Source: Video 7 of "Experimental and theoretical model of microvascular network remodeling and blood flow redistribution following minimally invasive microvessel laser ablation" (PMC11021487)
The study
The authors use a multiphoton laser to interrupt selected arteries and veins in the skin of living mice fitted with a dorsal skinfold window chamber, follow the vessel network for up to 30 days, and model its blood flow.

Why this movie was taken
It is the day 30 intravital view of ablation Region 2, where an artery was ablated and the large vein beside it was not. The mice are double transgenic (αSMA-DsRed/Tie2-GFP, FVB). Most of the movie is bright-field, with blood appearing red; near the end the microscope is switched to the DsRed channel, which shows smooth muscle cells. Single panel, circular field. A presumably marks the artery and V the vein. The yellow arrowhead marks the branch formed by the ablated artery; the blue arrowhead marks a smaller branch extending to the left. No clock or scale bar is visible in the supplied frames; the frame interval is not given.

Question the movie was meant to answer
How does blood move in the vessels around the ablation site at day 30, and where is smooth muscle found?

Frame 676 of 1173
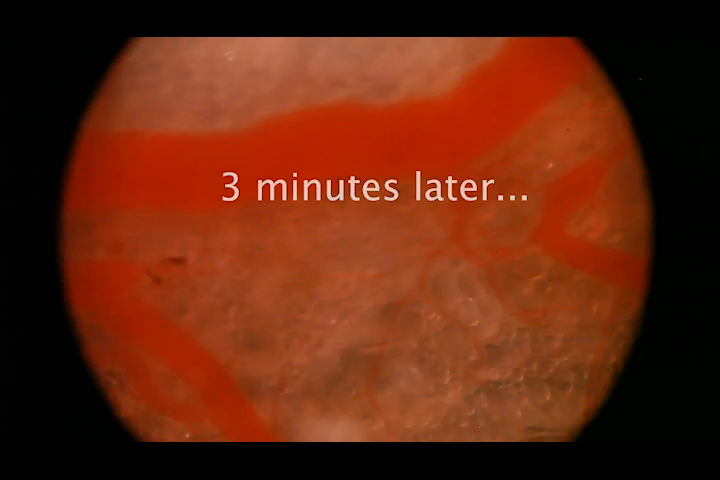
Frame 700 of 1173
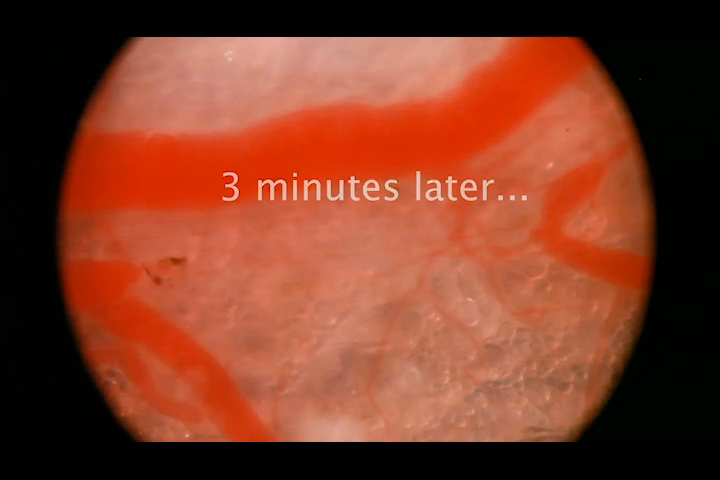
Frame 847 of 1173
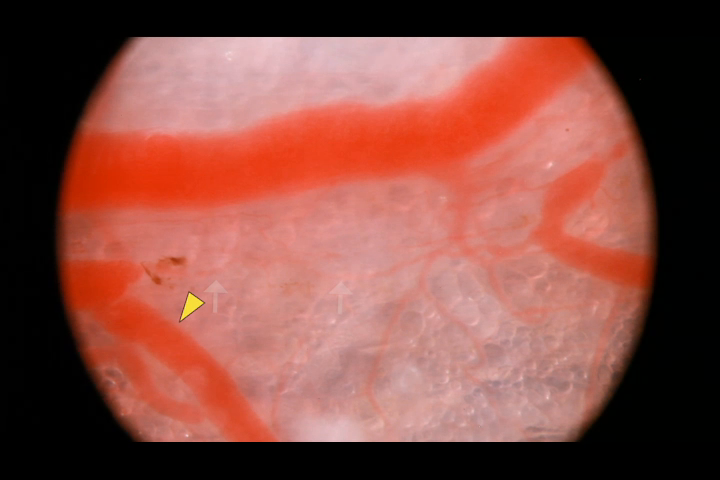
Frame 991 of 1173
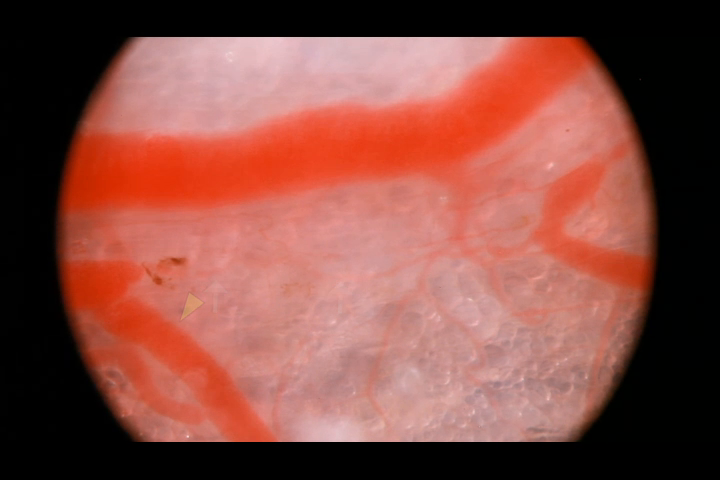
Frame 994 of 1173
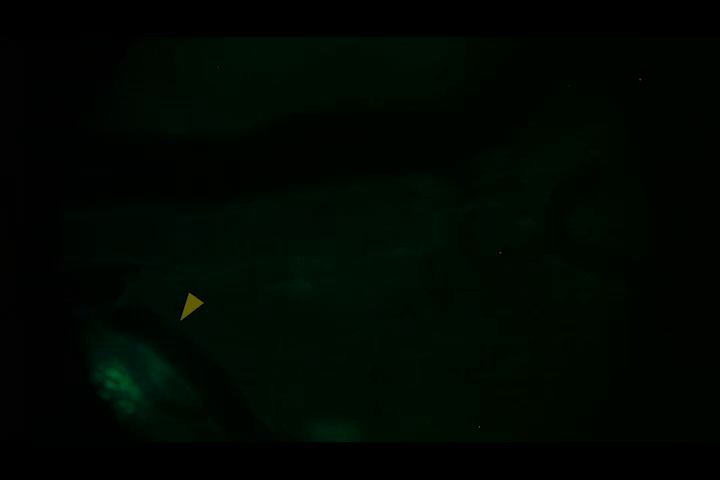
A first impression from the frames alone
Two opposing blood streams converge inside one arterial branch, and the side branch is the probable outlet. Seen (frame-to-frame tracking in notes 11-12): red cells enter from the trunk and from the branch's far end and meet near the blue-arrowhead mouth. This is more than a simple forward or retrograde branch; it implies a pressure balance point inside a muscular artery. Established: colliding streams expose endothelium to low or changing shear, and arterial networks can carry such watersheds. Inference: small tone changes upstream could move the point and reverse a segment without changing calibre, which could explain the authors' retrograde description before the pause.

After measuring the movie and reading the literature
Two blood streams meet in one regrowing artery
In one mouse, thirty days after a skin artery was cut by laser, blood entered one of its branches from both ends and met near a small side branch, although the authors describe the flow there simply as having reversed.

Two limits come first. Flow in the proposed outlet, the blue-arrowhead branch, could not be tracked. And the lower limb's lag-2 signal, though negative in 3 of 3 blocks, never exceeded the shuffled null.

The branch at the yellow arrowhead leaves the stump of the ablated artery. After the three-minute pause, does blood enter it from both ends? In six non-overlapping 40-frame windows the texture moves away from the trunk in the upper limb and back toward it in the lower limb in 6 of 6. Both limbs exceed the null in 4 of 6, and no window shows a significant contrary sign. Shorter windows pass less often (3 of 8), as expected with fewer frames, but never contradict. Pooled, velocity is +3 to +4 above, falls to zero at s 130-148, and is -6 to -8 below. Two-dimensional vectors agree. Control tissue is at zero at lag 1. Green keeps both signs in three lumen strips; blue is weaker below.

The zero lies beside the side-branch mouth, within one continuous pair of DsRed walls. Blood entering from both ends must leave between them, so the side branch is the likely outlet. This is inference, helped by the authors' remark that considerable flow enters it.

Upper inflow falls from 8 to 3 px while lower inflow tends to rise. Their sum ranges from 11 to 18, so I no longer claim it is constant. Before the pause, retrograde mid-branch motion near -22 px is significant in 2 of 11 windows; it agrees with the legend but is thin. Branch width is unchanged within 1 px. The cause of the switch and the shear on the endothelium were not tested.

Other movies neither repeat nor firmly exclude it: day 6 shows retrograde upper-limb flow, day 23 a weak retrograde signal, and Region 1 day 20 was not measurable. The finding is one branch in one mouse.

The paper gives most ingredients: unstable flow, reversal, side-branch inflow, and opposing pressure with stagnation in Region 1. It says artery 6, probably this branch, had its direction restored at day 30. Its post-ablation model shows no reversal in the downward arteries. None says that flow below the side branch stays retrograde. A review describes bidirectional anastomoses and segment-wise reversal in brain arteries.

So this is a sound observation of a known kind of haemodynamics. What is left as new is narrow: 'restored' flow can apply to only part of a branch. High-speed velocimetry in both limbs and the side branch would decide it.

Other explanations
1) Aliasing of one fast stream, so the lower-limb sign is wrong (about 9%). For: lower-limb lag-2 not above null in 3 of 3 blocks and speeds up to 15 px. Against: signs agree in 6 of 6 windows, lag-2 signs are all negative, and velocity falls smoothly to zero from above.
2) Two vessels overlapping in depth (about 4%). For: bright-field has no depth section and a bright wall line crosses part of the mouth. Against: one pair of continuous walls, and green keeps both signs in 3 of 3 strips.
3) Tissue motion, focus or compression (about 2%). For: static zero peaks are common and weaken the blue channel. Against: control tissue at zero; motion would not give opposite signs in the two limbs.
4) Converging flow with another, unseen outlet, for example below the focal plane (about 10%, compatible with convergence). Not excluded, because blue-branch velocity could not be measured.

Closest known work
Nearest: PMC11021487 (opened), the same movie. Same: reversal, instability, side-branch inflow and, in Region 1, opposing pressure with stagnation. New here: after the pause only the part above the side branch runs forward, the part below stays retrograde.
PMC9232412 (opened), review: leptomeningeal anastomoses with near-equal end pressures and low, intermittent, bidirectional flow; after ICA occlusion a proximal PCA segment reverses while the distal part stays forward. Same principle; differs in organ, and there the flow is not shown converging on a side branch.
PMC12616917 (opened): no matching passage.
PMC6118158 (search opening only): reversed-flow collateral segments show amplified arteriogenesis.

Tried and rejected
Withdrawn from the first version: roughly constant summed inflow (it ranges 11-18) and the word bistable (one switch seen). Narrowed: the retrograde state before the pause rests on 2 of 11 windows (frames 125-204). Whole-field registration failed during refocusing. Blue-branch velocimetry gave a static peak. The step at the mouth in frames 5-100 was noise level, though one 40-frame window gave -31 just above null. Region 1 day 20 was motion-dominated. No absolute speeds: no scale or clock.

